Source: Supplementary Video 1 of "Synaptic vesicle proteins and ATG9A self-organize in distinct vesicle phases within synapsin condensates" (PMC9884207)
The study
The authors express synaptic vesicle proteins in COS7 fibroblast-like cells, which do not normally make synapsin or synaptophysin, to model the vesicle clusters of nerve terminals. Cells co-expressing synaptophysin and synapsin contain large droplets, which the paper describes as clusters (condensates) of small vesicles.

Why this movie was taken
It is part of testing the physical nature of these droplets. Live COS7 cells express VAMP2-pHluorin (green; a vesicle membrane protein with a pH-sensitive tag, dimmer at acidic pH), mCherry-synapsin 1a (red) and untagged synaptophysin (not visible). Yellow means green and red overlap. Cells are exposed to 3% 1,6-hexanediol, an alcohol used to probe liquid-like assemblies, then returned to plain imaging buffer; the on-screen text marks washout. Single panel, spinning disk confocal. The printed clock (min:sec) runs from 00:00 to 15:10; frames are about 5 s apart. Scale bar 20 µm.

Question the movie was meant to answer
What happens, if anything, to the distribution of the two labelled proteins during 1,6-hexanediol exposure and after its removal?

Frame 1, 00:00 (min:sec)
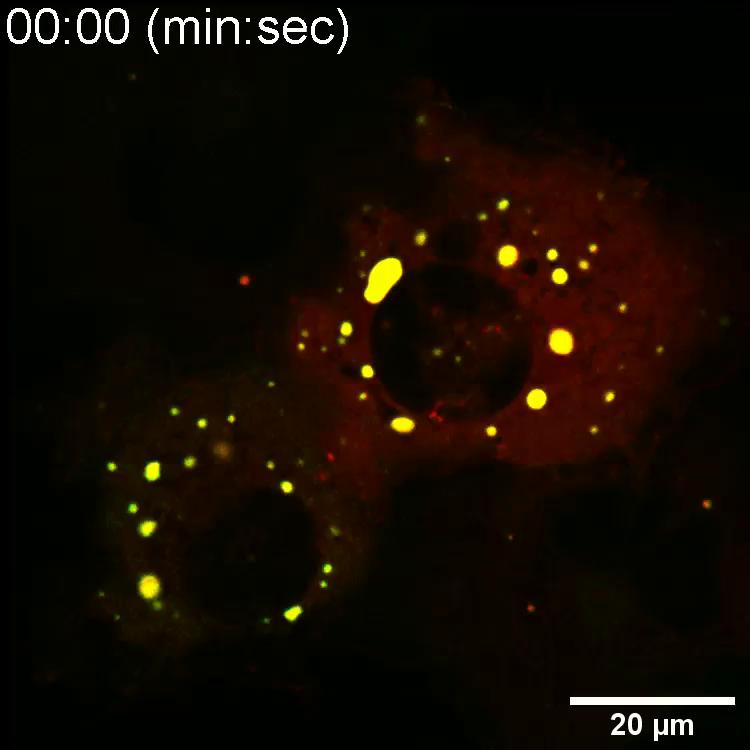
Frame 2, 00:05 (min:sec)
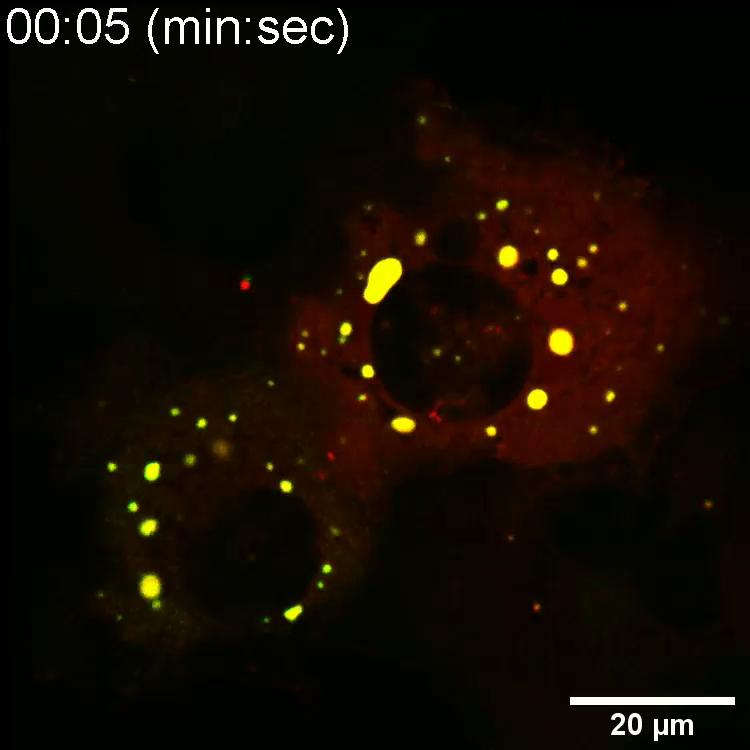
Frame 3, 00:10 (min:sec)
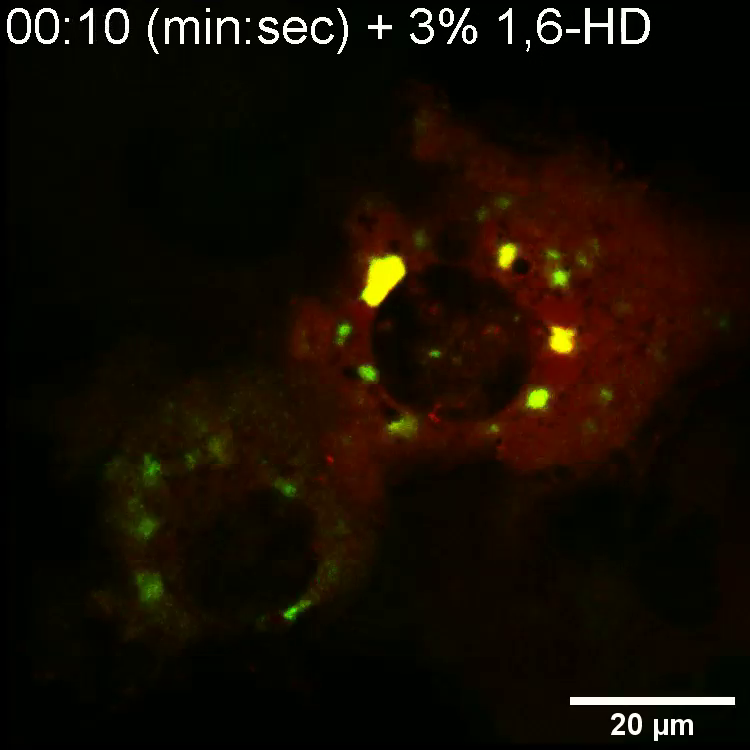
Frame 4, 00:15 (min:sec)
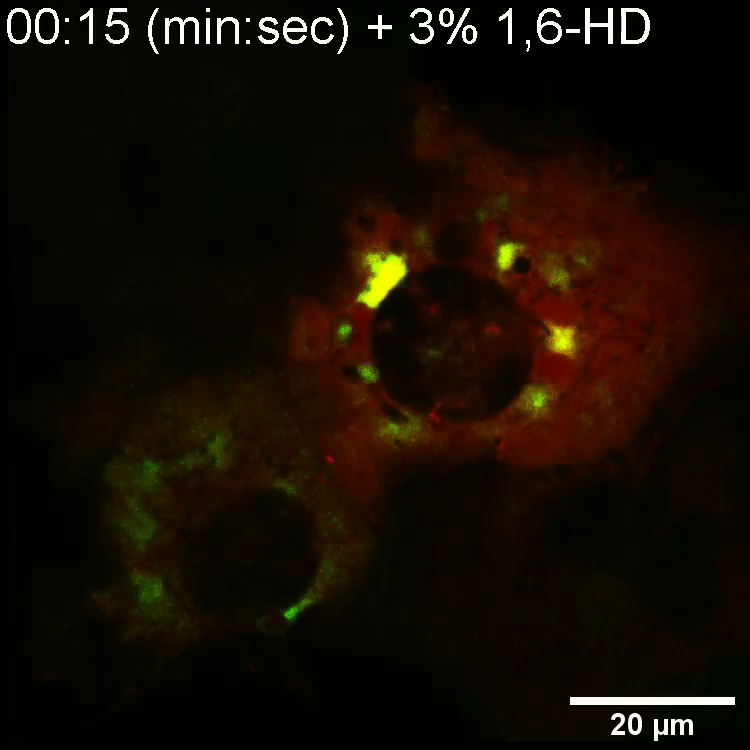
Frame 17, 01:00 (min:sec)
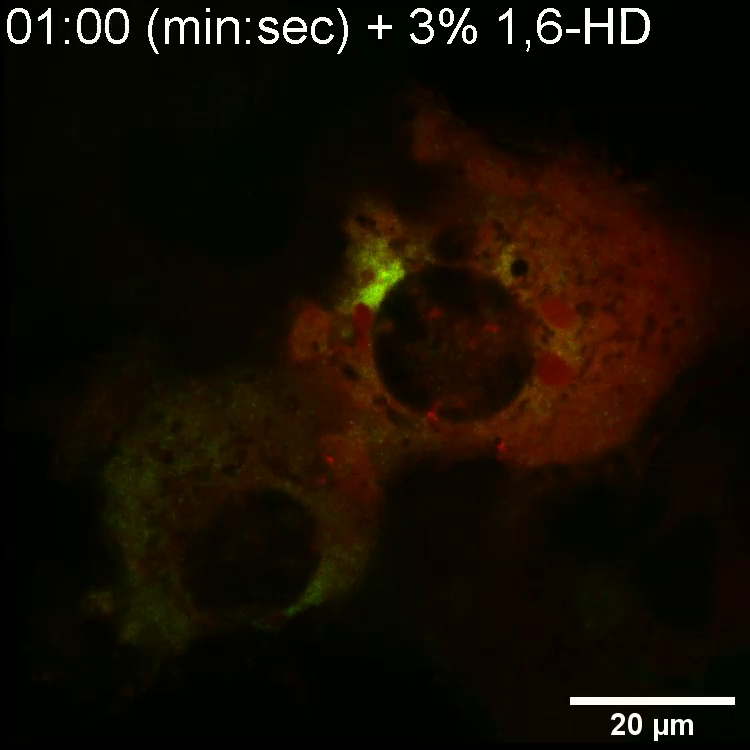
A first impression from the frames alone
Synapsin leaves first, exposing short-lived VAMP2-rich, synapsin-poor remnants. Seen: at 00:10 small clusters have lost most synapsin but remain as compact or ragged VAMP2 patches, while the largest bodies still hold both proteins. The VAMP2 patches then blur over seconds, and the largest leaves a synapsin-depleted VAMP2 band against the nucleus at about 00:30. Inference: synapsin is the drug-sensitive binder, and crowded vesicles outlast it either through slow diffusion or through a weaker synapsin-independent cohesion, perhaps via synaptophysin or VAMP2. The movie cannot separate these two. A two-step disassembly is more informative than simple dissolution.

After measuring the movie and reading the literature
Synapsin leaves dissolving clusters before vesicle protein
When an alcohol dissolves these artificial vesicle droplets, most lose the soluble linker protein synapsin faster than the vesicle protein VAMP2, so for seconds to about a minute some vesicle-rich patches with reduced synapsin are left.

Droplets in these cells are packed vesicles held with synapsin. The first reader proposed that hexanediol strips synapsin first and exposes short-lived VAMP2 patches. At the first drug frame, 34 of 38 droplets in two cells keep relatively more VAMP2 than synapsin (medians 29% and 11%), including all 26 with a visible remnant. A different background gives 34 of 38 again. Saturation is heavy at baseline; the 14 unsaturated droplets agree (11/14, p=0.004, or 12/14, p=0.009), with a smaller effect. Most remnants are synapsin-poor rather than synapsin-free: under 5% synapsin in only 2 of 26 at 00:10 and 3 of 16 at 00:15. The largest body is depleted but keeps measurable synapsin.

Artefacts do not explain the main result. Sequential channel reading could produce the lags near one second, so the order in those small droplets is unproven, but not lags of 4-40 s. Drift is half a pixel. Alkalinisation can brighten pHluorin about 1.9-fold, yet a vesicle pHluorin in neurons stays flat in hexanediol, and two movies with EGFP tags show the same order: 39 of 44 unsaturated neuronal boutons, though small, and 19 of 24 ATG9A clusters, weak when unsaturated and with two shells reversed.

The cause is not tested. The simplest account is mobility: synapsin is peripheral and exchanges fast, VAMP2 must travel with its vesicle. The paper's photobleaching in COS7 droplets shows this difference. Against it, synapsin recovers slowly in neuronal boutons, and my spreading test is mixed: many remnants widen, but two methods give different rates, and two remnants beside the nucleus, including the clearest synapsin-poor one, fade without clear widening. Weak cohesion between vesicles, confinement by organelles or loss out of the plane remain possible there. That synapsin is the drug-sensitive binder is inference.

The paper reports reversible dispersion, but its figures skip the first minute in COS7 cells and quantify dispersion for synapsin only. The nearest paper opened found, in fixed neurons after one minute of hexanediol, VGLUT1 dispersed to a lesser extent than synapsin. What remains new is the live sequence within droplets. It follows from known exchange rates, so I count it a real, modest new case of a known kind. Simultaneous sub-second imaging with unsaturated data and a pH-insensitive tag would decide between diffusion and residual cohesion.

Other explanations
1. Weak vesicle-vesicle cohesion without synapsin, about 15% as a contributor. FOR: 2 of 11 fitted remnants, both left of the upper nucleus, do not widen; synaptophysin tails can condense alone. AGAINST: engineered tail droplets dissolve in seconds in 3% 1,6-HD. Confinement by neighbouring organelles (dark holes beside them), or loss out of the plane, would look the same.
2. pHluorin brightening, under 5%. FOR: NH4Cl raises droplet VAMP2-pH about 1.9-fold. AGAINST: vGlut-pH in neurons stays flat for the first minute of 1,6-HD (Supp. Fig. 4a); R/G falls 2.5-3 fold; EGFP tags agree. Not tested for VAMP2-pH in COS7.
3. Sequential channel acquisition, under 5% overall. May account for the 0.5-1.5 s lags, so order in those small clusters is unproven; cannot account for 4-40 s.
4. Saturation or gamma, under 5%. Unsaturated clusters agree. A gamma mismatch of about 1.4-2.2 would equalise most of them, but cannot give zero red excess beside strong green, as red cytosol is well above black. Size of lag in saturated bodies is uncertain.
5. Focus or drift: 0.5 px.
6. Pre-existing Golgi/endosomes: measured remnants sit on two-colour droplets. Some cells in Fig. 1c have perinuclear VAMP2-pH patches, so a Golgi contribution under the largest body is not excluded.

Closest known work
Nearest: PMC10209458 (passages opened): 1 min of 3% 1,6-HD in neurons, fixed, disperses synapsin, and VGLUT1 'to lesser extent'. Same ordering. What is left as new: the live, within-droplet sequence in COS7 and transient synapsin-poor remnants.
PMC9884207 (source, passages opened): FRAP shows faster synapsin than vesicle-protein exchange; no dissolution sequence.
PMC7801664 (passages opened): same droplets; 1,6-HD decay of droplets measured live with mCherry-synapsin, synaptophysin by fixed staining; no comparison of the two in passages read.
PMC8424992 (passages opened): engineered synaptophysin-tail droplets dissolve within seconds in 1,6-HD.
PMC10593750 (passages opened): synaptophysin in boutons 0.049 um2/s.
PMC8002314 (review passages): activity releases synapsin from vesicles, citing Chi 2001, which I did not open.
PMC13496291 (passages): RNase disperses both; no order given in passages read.

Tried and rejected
Red log-slope decay constants: unusable, excess near zero. Late pixel-wise red/green slope in the largest body (0.46-0.6) as bound synapsin: confounded by cell thickness. Diffusion coefficients: two methods disagree, so no single value is claimed; my first draft's statement that most remnants spread at the published mobility is withdrawn. Whole-cell green as a pH check: +13% in the upper cell while red rose 10%; lower cell near flat; uninformative because of clipping. Searches found no paper describing the live sequence.

